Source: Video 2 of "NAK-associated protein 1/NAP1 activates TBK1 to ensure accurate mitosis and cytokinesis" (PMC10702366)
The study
The authors ask whether NAP1, known as an adaptor for the kinase TBK1 in innate immunity, has a role in cell division. In the near-diploid human line DLD-1 they tagged endogenous NAP1 with FKBP12(F36V), so that adding the small molecule dTAGv-1 sends NAP1 for degradation by the proteasome.

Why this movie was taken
It is one of several live recordings (Videos 2-5) of dTAGv-1-treated cells, to be compared with an untreated cell (Video 1). The cells are an asynchronous population, given 1 µM dTAGv-1 for 1 h before imaging and kept in it during imaging. Grey is the brightfield image; red is H2B-mCherry, a transiently transfected histone marker of nuclei and chromosomes, so not every cell is red. Single panel, 40x objective, one image every 3 min; the printed clock (h:min) runs from 00:00 to 04:57 and counts from the start of imaging, not from drug addition. No scale bar is visible.

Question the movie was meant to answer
When NAP1 is degraded, do labelled cells enter division during the recording, and if so, how does each stage proceed, how long does it take, and what is the outcome?

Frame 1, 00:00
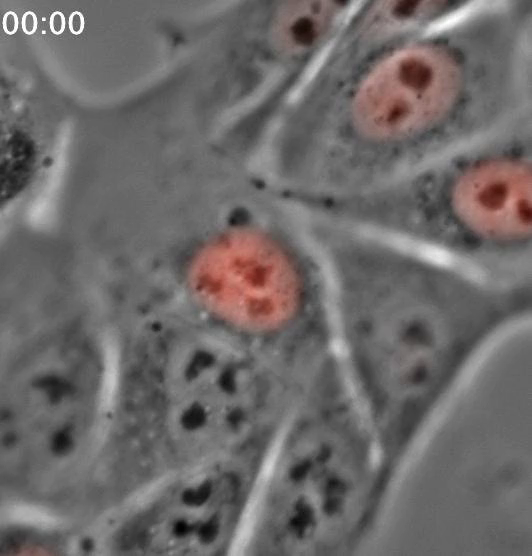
DLD-1 colon cancer cells grow here as a flat epithelial sheet, with thickened edges where neighbours meet and some open ground around them. To divide, such a cell must condense its chromosomes, dismantle its nucleoli and nuclear envelope, round up, align chromosomes on a spindle, separate them, then cleave. NAP1 (AZI2) is known as an adaptor that helps activate TBK1 [PMC10936636], and in other human cells active TBK1 sits at centrosomes in prophase and prometaphase, where it supports spindle assembly [PMC4682058]. With the tagged NAP1 targeted for proteasomal degradation for the past hour, the movie asks whether division still runs on time and accurately. NAP1 itself is not visible, so its loss is inferred from the treatment.

At the start, all the cells whose nuclei can be read are in interphase or, at most, on the verge of leaving it. The labelled nuclei are smooth ovals of H2B-mCherry, so chromatin is decondensed, and brightfield shows large dark nucleoli inside them and inside unlabelled neighbours, so ribosome production sites are intact. The histone signal itself does not dip visibly at the central cell's nucleoli. That cell is still spread, and its nucleus gives no sure sign of prophase. Its stronger H2B signal may simply reflect transfection level, so it does not reveal whether the cell is in G1, S or G2.

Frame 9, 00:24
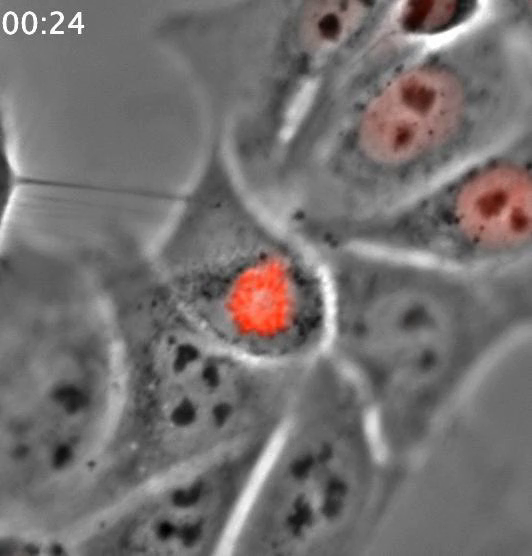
The central cell has entered mitosis and reached prometaphase, so targeting NAP1 for degradation has not blocked entry here. Its nucleoli are distinct at 00:03 but fade by 00:09 as the chromatin turns granular, consistent with CDK1-cyclin B shutting down ribosomal transcription while condensin compacts the chromosomes. This places the cell in late G2 or early prophase at the start, which the first frame could not settle. By 00:12-00:15 the smooth nuclear border has given way to ragged chromosome threads, so the envelope probably broke down around then.

By 00:21 the chromosomes have gathered into a compact ring with a paler centre, the rosette that in other human cells forms around the early spindle, here probably seen near end-on. At 00:24 a lump still projects from it, so alignment is not established. H2B-mCherry brightens mainly because the chromatin is concentrated. The cell is also rounding, probably through cortical actomyosin tension and weakened adhesion, drawing granular cytoplasm around the chromosomes.

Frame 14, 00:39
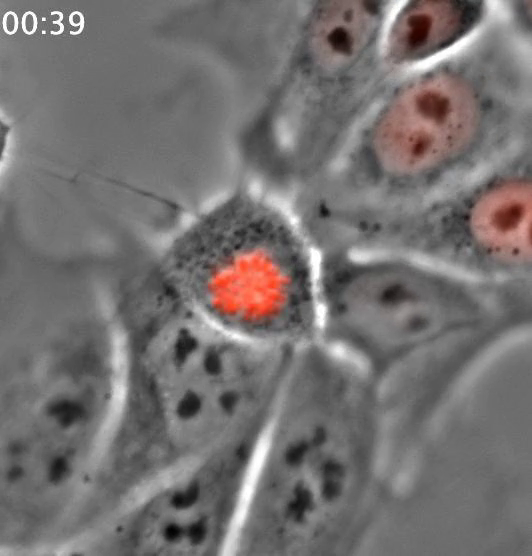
The central cell remains in mitosis before anaphase, still rearranging its chromosomes while it finishes rounding. The lump that projected from the rosette is drawn in by about 00:30, but other chromosomes jut out at 00:33, and by 00:39 the mass is a more even, scalloped disc with its paler centre largely filled in. Spindle microtubules and kinetochore motors are probably still capturing and moving chromosomes. Seen nearly end-on, a metaphase plate would also look like a disc, so full alignment cannot be confirmed. Some 25 min after probable envelope breakdown, sisters remain together, as expected while the spindle checkpoint restrains APC/C; this is not yet clearly a delay.

The cell's spread upper extension has pulled in and granular cytoplasm now surrounds the chromosomes, fitting cortical contraction and loosened substrate adhesion. A thin strand still runs from its edge across the open ground. Neighbouring nuclei keep their nucleoli, so they remain in interphase.

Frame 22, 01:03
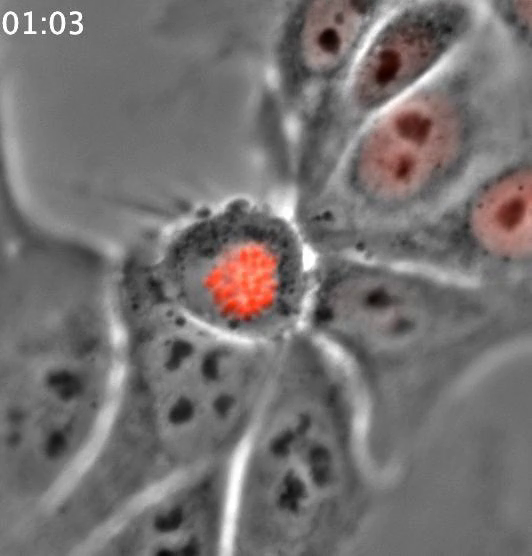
The central cell is still held before anaphase, now roughly 50 min after its envelope probably broke down. The untreated cell of this study separates its sisters within about half an hour of losing its smooth nuclear border, so this mitosis is already prolonged, although one control cell is a thin standard. The H2B-mCherry mass changes outline without splitting: chromosomes jut out again at 00:42, one side flattens by 00:48, and at 01:03 it is still a knobbly, broad cluster rather than an edge-on plate. Unattached kinetochores would keep the checkpoint on, though a tilted plate could look similar.

From about 00:48-00:51 a granule-free zone stands out beside the chromosomes, away from the flattened side, where only a small clear wedge had shown earlier. Spindles exclude organelles, so this probably marks part of the spindle, lying off-centre or tilted.

Rounding continues: the outline becomes more circular, small dark bulges appear along the free upper margin from about 00:51, probably blebs from a contracting cortex, and the long strand fades. Neighbours remain in interphase while their edges shift around the cell.

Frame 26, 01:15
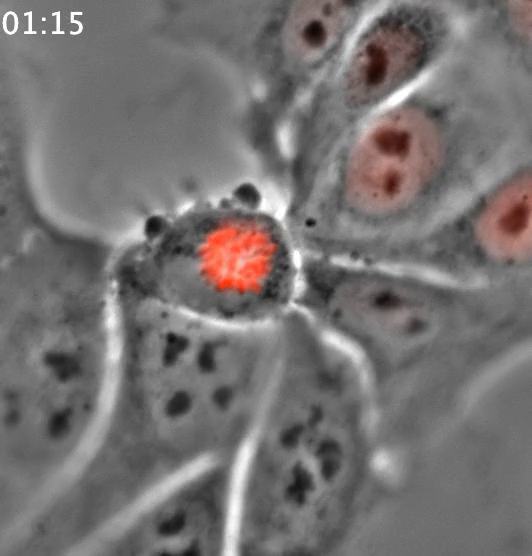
The central cell is still held before anaphase about an hour after its envelope probably broke down, and its chromosomes have reorganised without separating. The mass loses its pointed side after 01:06, is nearly square by 01:09-01:12, and by 01:15 is a rounder rosette with arms pointing outward around a paler centre. This arrangement fits kinetochores held centrally while microtubules and chromokinesins push the arms out, as in a plate seen near a pole. A monopolar spindle could also make a rosette, so bipolarity is unproven. The granule-free zone persists and widens beside the mass, favouring a tilted or off-centre spindle over a purely end-on one.

The cortex is now blebbing vigorously on its free side: two large blebs at 01:09 are mostly gone by 01:12, and others stand out by 01:15. Such turnover fits pressure detaching membrane from a contractile cortex, then actomyosin pulling it back. The cell has become somewhat oval, so rounding is not steadily progressing. Neighbours remain in interphase.

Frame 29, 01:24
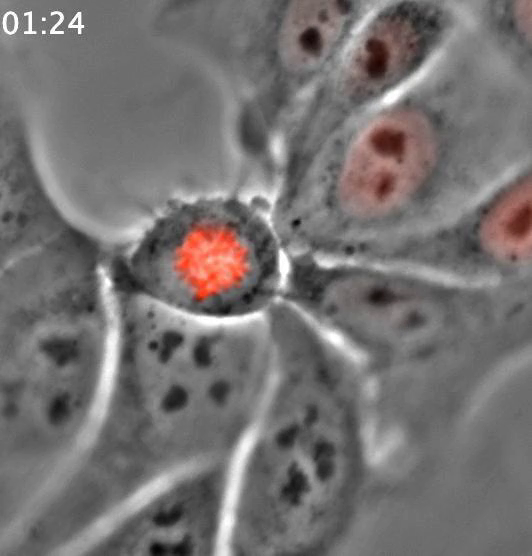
The central cell is still held before anaphase, about 70 min after its envelope probably broke down, but its whole spindle region seems to be recentring. The H2B-mCherry rosette stays near the side facing its labelled neighbours until 01:21, then lies closer to the cell's middle at 01:24. The granule-free zone, previously widest on one side, narrows there and now also shows as a rim on the opposite side, which suggests the spindle moved or tilted with its chromosomes. Dynein pulling on astral microtubules could do this, as could cytoplasmic flow. Chromosome arms still project and one lump juts out by 01:21-01:24, so full alignment and bipolarity remain unproven.

The cortex briefly gives way: several small blebs at 01:18 are followed by one bleb about as wide as the chromosome mass at 01:21, largely gone by 01:24. Such a fast return suggests that actomyosin reassembled under the membrane and pulled it in, so the cell remains viable and contractile. Neighbours keep their nucleoli.

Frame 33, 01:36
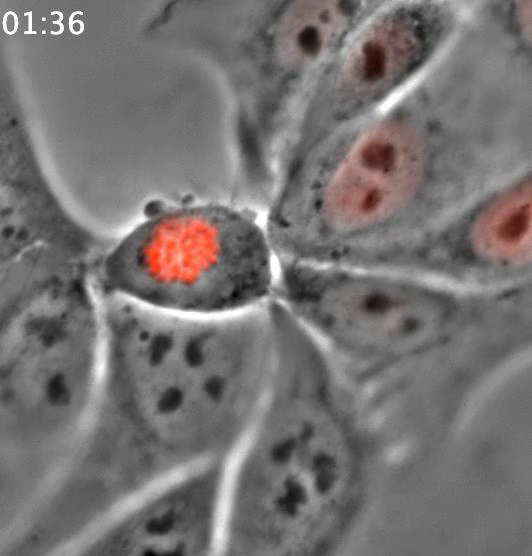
The central cell is still held before anaphase, a little over 80 min after its envelope probably broke down, and its chromosomes keep travelling instead of settling. The last note's "recentring" was only a passing position: the H2B-mCherry mass continues past the middle, and by 01:36 it lies away from the labelled neighbours and close to the free margin. Granular cytoplasm fills the end it left, while the clearer zone shifts around it, now most evident below and beside the chromosomes. The spindle is therefore probably moving or rocking as a unit, through uneven cortical dynein pulling or flow driven by a contracting cortex.

Projecting arms and a lump persist to 01:33, then the outline becomes more compact at 01:36. This could be better congression or a change in tilt; the sisters have not separated.

A broad bleb at 01:30 is gone by 01:33, leaving small round ones along the free side. The cell is more lens-shaped, so rounding remains incomplete. Neighbours stay in interphase.

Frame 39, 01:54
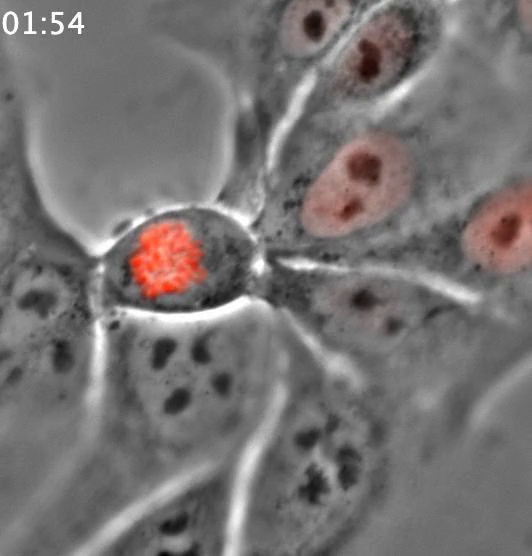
The central cell is still held before anaphase, now about 100 min after its envelope probably broke down, and the compact outline at 01:36 did not lead to sister separation. The H2B-mCherry mass remains one broad cluster that keeps changing shape: squarish at 01:42, jutting toward the labelled neighbours at 01:48, then notched on that side by 01:54. This weakens the idea that congression had just improved. Either some kinetochores still lack stable attachment and keep the checkpoint on, or an aligned plate is being viewed at changing tilts.

The mass stays against the free margin until 01:51, then by 01:54 has moved inward and farther from the labelled neighbours. A granule-poor zone now widens on the side it left, so the spindle probably shifted or turned with the chromosomes.

A broad bleb at 01:39 shrinks by 01:42 and is gone by 01:45; only small ones follow, suggesting the cortex is holding its membrane better. The pointed end has become blunter, but the cell remains dome-shaped. Neighbours stay in interphase.

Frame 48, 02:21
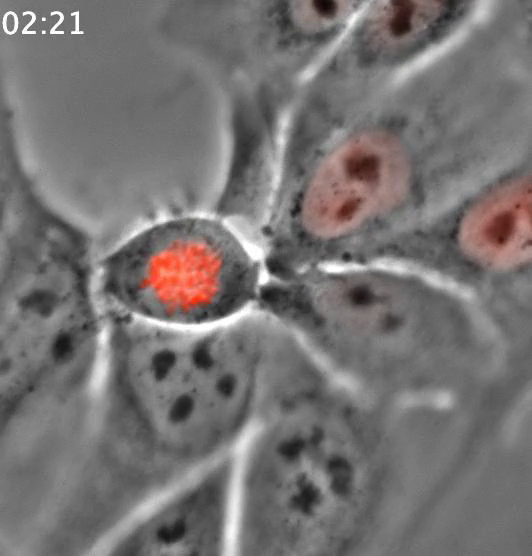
The central cell is still held before anaphase, a little over two hours after its envelope probably broke down, so its arrest is deepening without giving way. This is already about four times what the untreated cell needs. The chromosomes remain condensed, with no sister separation and no re-forming nucleus. This argues against mitotic slippage so far and suggests that CDK1-cyclin B is still active, probably because some kinetochores keep the checkpoint on. One treated and one untreated cell cannot by themselves tie the delay to NAP1 loss.

The H2B-mCherry cluster keeps a scalloped, many-armed outline and wanders: it returns to the end away from the labelled neighbours by 02:12, rises toward the free margin with an angular lump at 02:18, then lies near the cell's middle at 02:21, with one small projection. Such back-and-forth fits a spindle that is rocking rather than stably anchored at the cortex, though its poles remain unseen.

Large blebbing has mostly stopped, and short fibres stand along the free margin, probably retraction fibres. The cell stays lens-shaped; neighbours remain in interphase.

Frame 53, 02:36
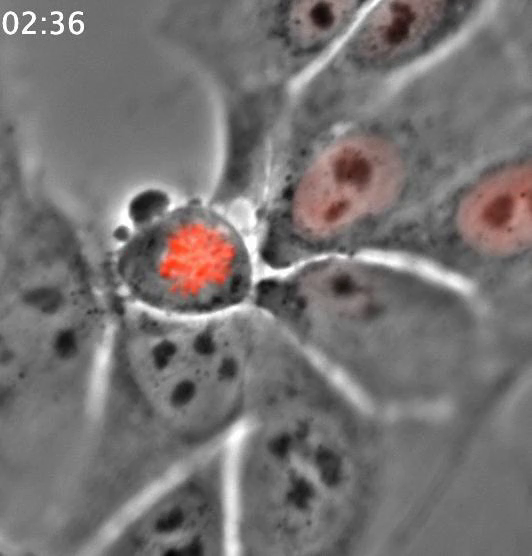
The central cell is still held before anaphase, nearly two and a half hours after its envelope probably broke down. Its H2B-mCherry cluster stays condensed and many-armed, with no sister separation, so the checkpoint has probably been neither satisfied nor bypassed.

The spindle region remains mobile, and moves abruptly. The chromosomes stay near the cell's middle until 02:27 and edge toward the free margin by 02:30. By 02:33 they have shifted to the side facing the labelled neighbours, by roughly a quarter of the cluster's width, and by 02:36 they rise toward the free margin. At 02:33 granular cytoplasm fills the vacated end, while a granule-poor patch and a projecting lump lie on the trailing side of the mass. Uneven dynein pulling or cytoplasmic flow could drive this.

Large blebbing had only paused: a small bleb at 02:27 is nearly gone by 02:30, then a large one stands out at 02:36 as the pointed end retracts and the cell becomes rounder. Renewed cortical contraction probably raised pressure and tore membrane from a weak spot. Neighbours keep their nucleoli.

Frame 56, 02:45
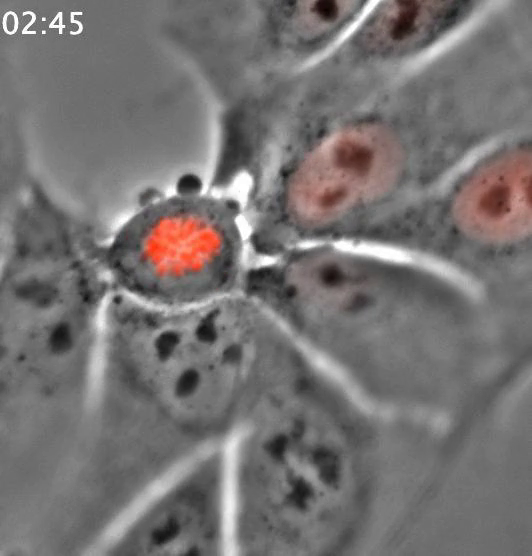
The central cell is still held before anaphase, about two and a half hours after its envelope probably broke down, with its H2B-mCherry chromosomes condensed and unseparated. The spindle region keeps relocating: by 02:39 the chromosomes have dropped from near the free margin to the border with the unlabelled neighbour, they stay low on that side at 02:42, then by 02:45 they are back near the middle, toward the free side.

At 02:42 a curved band of granules outlines a clear zone beside the chromosomes, and at 02:45 the clear zone lies mainly on the side they left. Mass and zone therefore probably swing together, as a spindle excluding organelles would. Chromosomes lying to one side of this zone fit either a tilted bipolar spindle or a monopolar one. At 02:45 the cluster becomes a smoother, narrower oval, covering about a tenth less area than at 02:39-02:42. A plate-like array turning partly edge-on would do this; tighter congression is the alternative.

The large bleb is retracted by 02:39, and another stands out by 02:45, so cortical contraction and repair continue. Neighbours remain in interphase.

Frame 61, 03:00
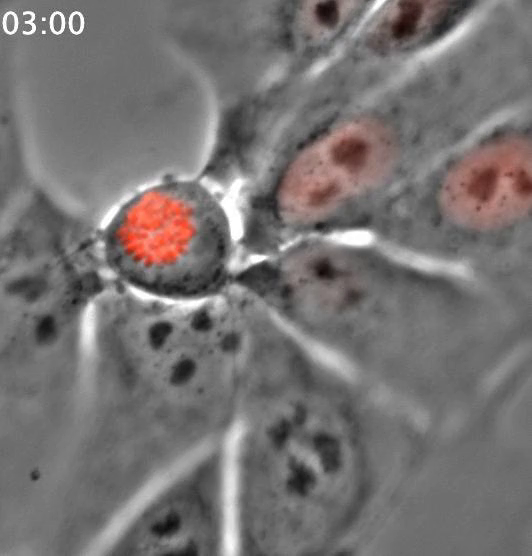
The central cell is still held before anaphase, about two and three-quarter hours after its envelope probably broke down, but its chromosomes now form a rounder, more even disc. Short, separate lobes fill it from 02:51 onward, as chromosome arms would in a rosette or plate seen nearly face-on, and prolonged condensation may also have shortened them. No sister separation follows, so better alignment remains possible but unproven.

The disc swings around the cell rather than settling: it reaches the end away from the labelled neighbours by 02:51, crosses along the free margin by 02:54-02:57, then returns by 03:00. The granule-poor zone stays on its inward side, beside it at 02:51, beneath it at 02:54-02:57, then beside it again. Chromosomes and spindle are therefore probably turning together, which a tilted bipolar or a monopolar spindle could explain.

The large bleb is gone by 02:48 and only small ones follow, while the cell loses its flattened ends and becomes rounder, so cortical tension is probably more evenly balanced. Neighbours remain in interphase.

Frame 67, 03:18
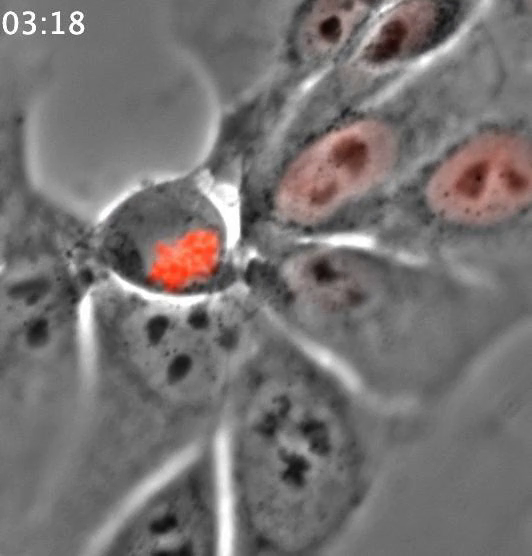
The central cell is still held before anaphase, about three hours after its envelope probably broke down, but its chromosome disc now seems to tip toward edge-on. The H2B-mCherry rosette travels along the free margin by 03:03, passes through the middle at 03:06-03:09, and by 03:12 lies low, toward the labelled neighbours. By 03:18 it has narrowed into a thick, uneven slanted band. Such rapid narrowing fits a plate-like array turning with its spindle better than sudden congression, and no sisters separate.

A broad granule-poor zone opens on the band's inward side, with granules packed into the far pointed end, while the other side lies close to the cortex. A centred bipolar spindle should leave clear space on both sides, so this favours a strongly off-centre or tilted spindle, or a monopolar one.

The rounding at 03:00 did not last: the cell is dome-shaped and pointed again, though its small blebs are mostly gone by 03:12. Neighbours remain in interphase.

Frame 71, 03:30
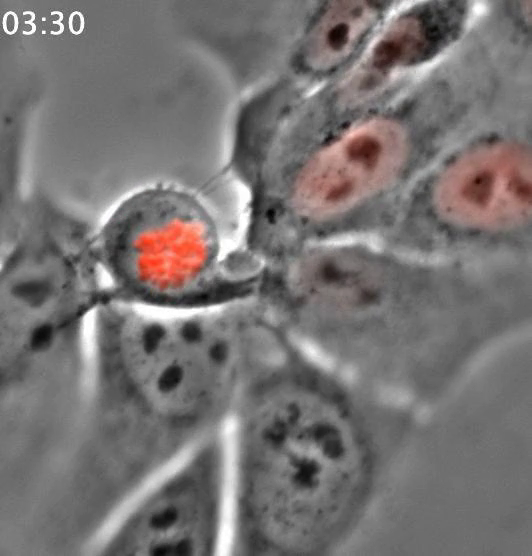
The central cell is still held before anaphase, about three and a quarter hours after its envelope probably broke down. The edge-on view at 03:18 lasted no more than a few minutes: by 03:21 the H2B-mCherry band has opened back into a broad rosette, which supports a tipping array rather than new congression. The chromosomes then swing to the end away from the labelled neighbours at 03:24, with clear cytoplasm on the side they left, and return toward the middle by 03:27. There a paler rim nearly encircles them, as expected if a spindle now points roughly along the line of sight; one pole or two would look alike. A shallow notch at 03:30 is not sister separation.

The cell body pulls into a rounder dome, leaving granular cytoplasm in a flat strip along the unlabelled neighbour. Thin strands, probably retraction fibres, still tether its free side, and a bleb grows at the end facing the labelled cells from 03:27. Cortical contraction therefore continues, while neighbours remain in interphase.

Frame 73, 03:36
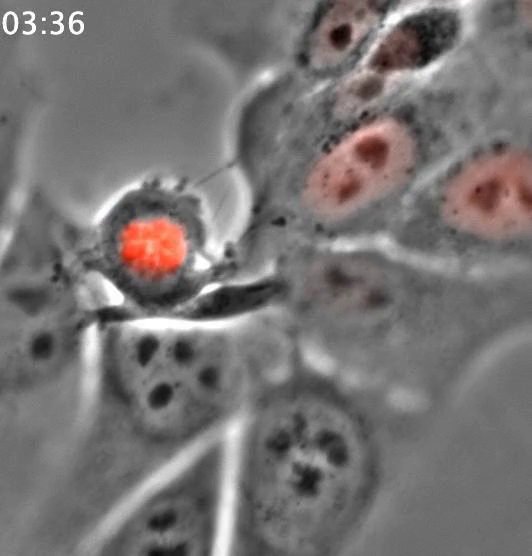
The central cell is still held before anaphase, almost three and a half hours after its envelope probably broke down, but its body has abruptly contracted. The bleb facing the labelled cells flattens by 03:33. By 03:36 only a thin, beaded process remains there, while the cell narrows, pulls away from its surroundings and grows a ragged, finely blebbed edge. Its cytoplasm looks darker and the clear rim around the chromosomes is less distinct. A strong actomyosin contraction could do this, but water loss and shrinkage at the start of death in mitosis would look similar; the next frames should tell whether it recovers.

The H2B-mCherry rosette becomes rounder by 03:33, then smaller and more compact by 03:36, still lobed and with no sister separation. Tilt or tighter packing could explain this; it is not yet the smooth clumping or fragmentation of apoptosis.

A bright gap partly separates the strip beside the unlabelled neighbour, so it may be a tethered remnant or another cell's edge. Neighbours remain in interphase.

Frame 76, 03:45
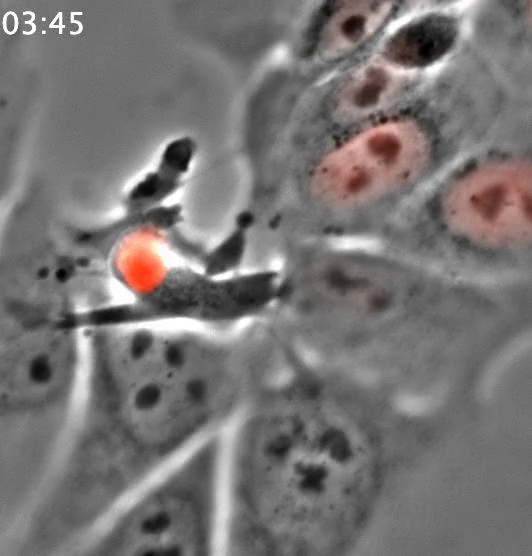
The central cell is ending its long arrest in a violent contraction, about three and a half hours after its envelope probably broke down and without visible sister separation. By 03:39 its H2B-mCherry lobes are blurring together and dark lobes bulge from its surface; by 03:42 its free side draws into a knobbly peak, and by 03:45 the cytoplasm is drawn out into dense lobes and beads around one small, smooth ball of chromatin. The visible chromatin outline shrinks by roughly a quarter from 03:33.

Two processes could look like this. In mitotic exit, falling CDK1 activity lets the Ki-67 coat collapse, so chromosomes cluster into one mass even without anaphase [PMC8786303], while a cortex with no midzone to focus RhoA could contract almost anywhere. In early apoptosis, caspases activate ROCK and chromatin condenses. Exit is the likelier: DLD-1 cells tend to slip out of a long arrest rather than die [PMC4868679], and another NAP1-degraded cell in this study contracts in the same way and goes on to rebuild a nucleus. The chromatin has not fragmented, and one-sided brightness within it follows the glare beside it, so it says nothing about packing.

The strip beside the unlabelled neighbour now looks continuous with the granular cytoplasm, so it is probably part of this cell. Readable neighbouring nuclei keep their nucleoli.

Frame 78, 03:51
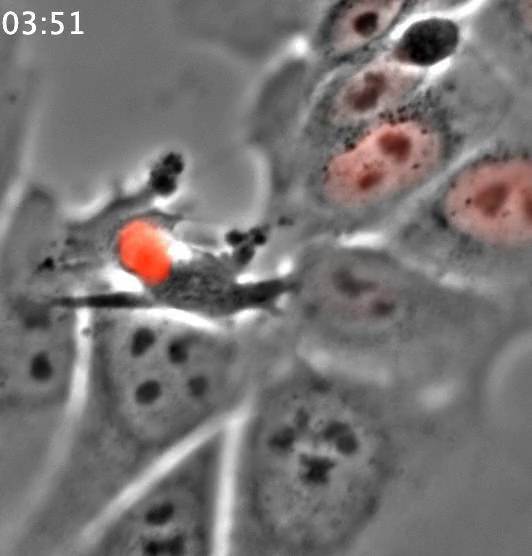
The central cell's contraction has passed its peak, and the cell stays in one piece around a single chromatin mass. The two dark lobes on its free side become knobbly stalks by 03:48, then tight clusters of small dense beads by 03:51. Actomyosin contraction with patchy cortical support could pinch cytoplasm into such beads; so could apoptosis, but the beads stay attached and the main body keeps its granular texture. The remaining cytoplasm lies in a granular strip along the unlabelled neighbour, and a pale, clear bubble stands beside the chromatin by 03:51, probably a fluid-filled bleb.

The H2B-mCherry mass changes from a ball to a slanted oval and has stopped shrinking. It has not split into fragments, as dying chromatin often does, nor into two sets, as a completed anaphase would leave it. No nucleoli are seen yet, so exit is favoured but unproven.

Among the labelled neighbours, a dense body that lay over one labelled nucleus becomes rounder and darker and slides off it by 03:51. The uncovered nucleus keeps its nucleolus, so this is probably a cell contracting next to it or on top of it, not mitosis.

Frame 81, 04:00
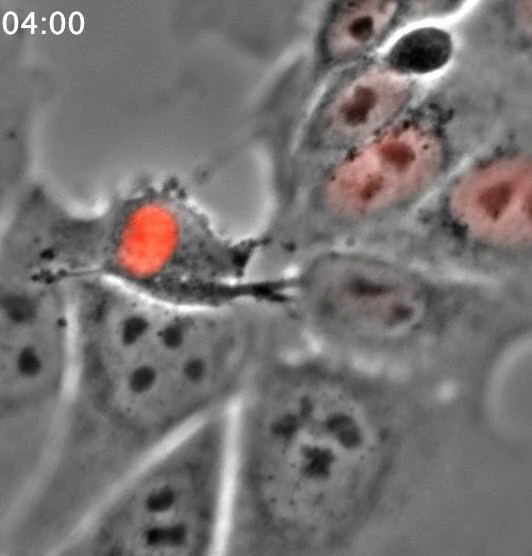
The central cell is recovering and is most likely slipping out of mitosis without separating its sisters. Its H2B-mCherry mass rounds up by 03:54, then enlarges into a smooth-edged oval by 04:00, about a quarter larger in outline than at 03:45, although glare hid part of it then. This fits chromatin decondensing inside a re-forming nuclear envelope, probably as cyclin B falls and CDK1 targets are dephosphorylated. Nucleoli are not yet clear.

The cytoplasm supports this. The clear bubble is gone by 03:54, granular cytoplasm fills the gaps around the nucleus by 04:00, and the beaded clusters dwindle to small knobs as the cell body broadens. The contraction from 03:36 was therefore probably the vigorous cortical squeezing of mitotic exit, followed by re-adhesion. Swelling late in death could also enlarge chromatin, but would not readily explain respreading.

A single nucleus with no daughter cell should hold doubled DNA. The dense body beside the labelled nuclei stays compact, its fate unclear.

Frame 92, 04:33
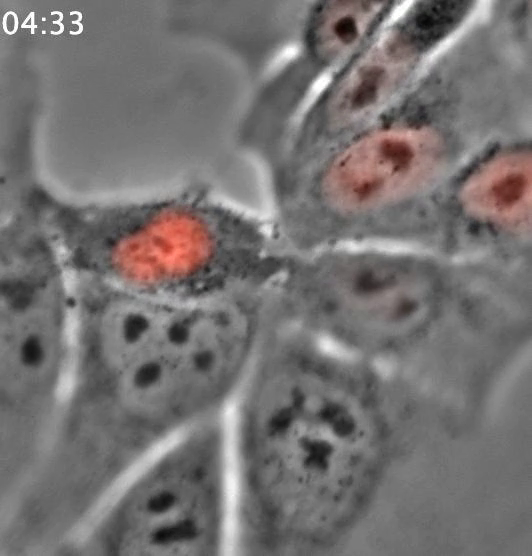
The central cell is now firmly back in an interphase-like state with one nucleus, which supports mitotic exit without division and effectively rules out death during this interval. Its H2B-mCherry nucleus lengthens and enlarges by 04:12 and by 04:33 covers over a third more area than at 04:00. From about 04:15-04:18 small dark bodies appear inside it in brightfield, clearest by 04:33. These are probably nucleoli re-forming as CDK1 activity falls and ribosomal transcription resumes, while nuclear import swells the nucleus. The histone signal dims as the chromatin spreads, without obvious holes at these bodies.

A shallow notch leaves the nucleus two-lobed, one lobe brighter than the other. The envelope may have closed around unevenly gathered chromosomes, or around sister sets that barely parted along the line of sight, so slippage and failed anaphase are hard to separate. Either should leave doubled DNA, though ploidy is not measured.

The cell meanwhile flattens, loses most surface knobs, and by 04:33 its thin processes have merged into broader edges, fitting renewed adhesion. The dense neighbour enlarges and elongates from about 04:21-04:27, so it was probably temporarily contracted, not dying.

